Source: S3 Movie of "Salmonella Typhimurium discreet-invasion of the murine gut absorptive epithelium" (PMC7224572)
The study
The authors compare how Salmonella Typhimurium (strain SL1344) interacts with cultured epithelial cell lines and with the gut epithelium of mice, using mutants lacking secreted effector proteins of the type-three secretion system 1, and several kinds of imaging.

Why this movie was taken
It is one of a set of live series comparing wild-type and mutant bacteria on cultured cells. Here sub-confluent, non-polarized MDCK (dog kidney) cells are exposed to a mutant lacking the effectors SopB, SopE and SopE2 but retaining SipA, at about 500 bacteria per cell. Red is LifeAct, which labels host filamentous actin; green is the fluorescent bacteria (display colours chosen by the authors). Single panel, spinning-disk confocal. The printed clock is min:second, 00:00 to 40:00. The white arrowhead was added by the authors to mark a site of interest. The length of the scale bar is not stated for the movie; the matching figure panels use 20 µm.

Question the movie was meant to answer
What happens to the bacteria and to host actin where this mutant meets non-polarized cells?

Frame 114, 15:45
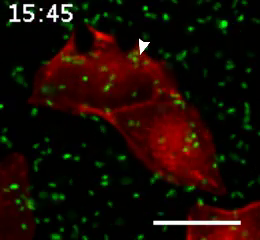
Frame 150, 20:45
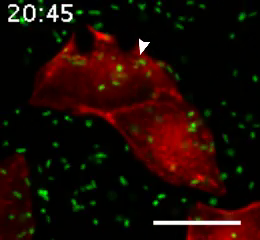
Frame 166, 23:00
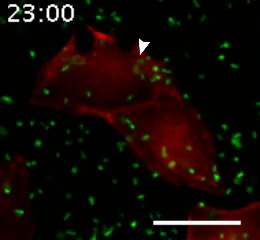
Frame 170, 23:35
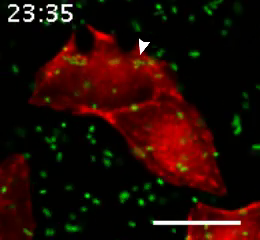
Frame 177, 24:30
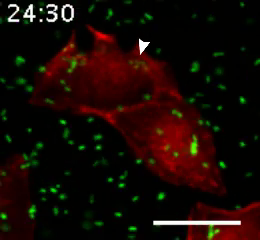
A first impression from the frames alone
Bacteria accumulate one by one, next to and often end to end with those already held, toward the host edge. Seen: the row gains a member near its corner-side end by about 14:00 and another at its outer end at about 32:00. A bacterium lodges at the pointed corner at about 20:05, and by the last minutes row and corner form an almost continuous beaded arc along the concave edge. The arrowhead chain gains a dim member at its outer end at about 37:40. Several additions therefore lie on the side facing the edge or corner. Inference: the host margin may supply the binding sites, or held bacteria may help later ones bind. Sudden appearance favours arrival over division.

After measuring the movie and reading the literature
Salmonella gather beside held neighbours without ruffles
On one dog-kidney cell, Salmonella that cannot make the cell ruffle stuck mostly close to Salmonella already held along one edge, although many shifted or left again, and one cell cannot tell us whether the place or the earlier bacteria attracted them.

The test that would settle the cause, a two-colour helper infection with this mutant over many cells, cannot be run on this movie, and no other movie repeats the condition. Everything below concerns one upper MDCK cell.

Salmonella lacking SopB, SopE and SopE2 can still enter cells through SipA, without actin ruffles. Ruffles are the usual reason several Salmonella enter together, so grouping without them is worth a look.

The grouping is real. Bacteria are held at two places under the upper edge early on, with more later. Of six clean landings, four come to rest about 0.8-1.3 µm from a held bacterium; one of the others soon left and one sat alone on another cell. The clearest, at the row's outer end, appears within one frame (230-231), too fast for division.

"One by one toward the edge" is too tidy. The corner bacterium probably came from the row by turning and sliding. The arrowhead site gained a bacterium on its left and lost it by frame 258. Automatic detection, which also counts shifts, gives 26 gains and 27 losses: turnover, not simple growth. The edgeward bias is weak. General brightening affects free bacteria as well.

Place matters. All 26 automatic gains lie in the top-edge region, which has 31% of the cell's area and 19% of its visits away from held bacteria. Nine are more than 8 px from any held bacterium. The lower cell, visited more, gained none. Held neighbours may matter too. Against raw traffic along the edge the clustering is not significant (p=0.10-0.11), but that traffic includes flicker of the held bacteria; removing it gives p=0.019 to 0.0001, probably too generous.

The paper fixed these very cells. Most grouped bacteria stain from outside, so they are docked, and one of the arrowhead pair has entered. The passages read do not discuss order, spacing or loss of docking.

The nearest paper, PMC3406100, shows Salmonella swimming along surfaces, stopping at obstacles and docking there. In PMC5023170 the same mutant does not help non-invasive bacteria enter. What remains new is small: contact-range landings with turnover beside non-ruffling bacteria, on one cell. I commit to favoured host sites (about 0.6), with help from earlier bacteria a live, untested alternative (about 0.22).

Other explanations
1. Held bacteria help later ones bind (obstacle, contact, or local effect on the membrane), about 0.22. For: four of six clean landings at contact range, flicker-corrected traffic test. Against: raw traffic p=0.10-0.11; 2 of 6 clean landings and 9 of 26 automatic gains away from held ones; one cell, two sites; same mutant gives no help in trans to non-invasive bacteria, though that is entry, not docking. Also fits a mixture with host sites.
2. Focus, display or better resolution of existing members, 0.08 as main cause. For: free bacteria brighten too; row members become resolved. Against: single-frame steps beside a steady reference.
3. Repositioning counted as arrival, 0.07 overall; likely for the corner, possible for frame 93, and common among the 26 automatic gains.
4. Division, 0.03. Against: a bacterium's worth of signal within one 8-s frame. Pre-existing doublets could still make some pairs.
Surface-accessible staining argues against clustering inside the cell for most.

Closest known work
Nearest: PMC3406100 (opened). Same: motile Salmonella stop and dock at preferred obstacles; ruffles made by a helper increase docking of a four-effector mutant. Differs: HeLa, mostly 6-12 min, obstacle is a rounded cell or ruffle. Its helper control without ruffles counts bacteria per whole cell, not distance to held ones.
PMC5023170 (opened): same strain (M516), HeLa; no pronounced ruffles, no help in trans; entry readout.
PMC9325389 (opened): doublets swim straighter and bind better; no chain accumulation in passages read.
PMC8406306 (opened): two-step attachment of engineered bacteria; no clustering in passages read.
PMC7224572 (opened): source paper.
Left as new: live, contact-range landing with turnover beside held bacteria of a non-ruffling mutant, on one cell. Misselwitz 2011 known only through citation, not opened.

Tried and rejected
Rejected as main causes: drift, repeated frames, bleaching. Raw brightness counts rejected because free bacteria brighten too. Normalising to (42,191) failed before it arrived, about frame 145. The corner as an independent arrival was dropped. Whole-cell random landing is too easy a null. My first draft leaned on raw traffic (p=0.11); that null is contaminated by held bacteria, and correcting it strengthens clustering, but over-corrects. Automatic gains are contaminated by shifts, so serve for position and turnover, not for counting bacteria. A check's bar length was wrong, replaced in a check. Seven searches (17, 18, 19, 24, 25, 32, 33) found no report of ruffle-free docking beside earlier docked Salmonella; a limited search of open papers.

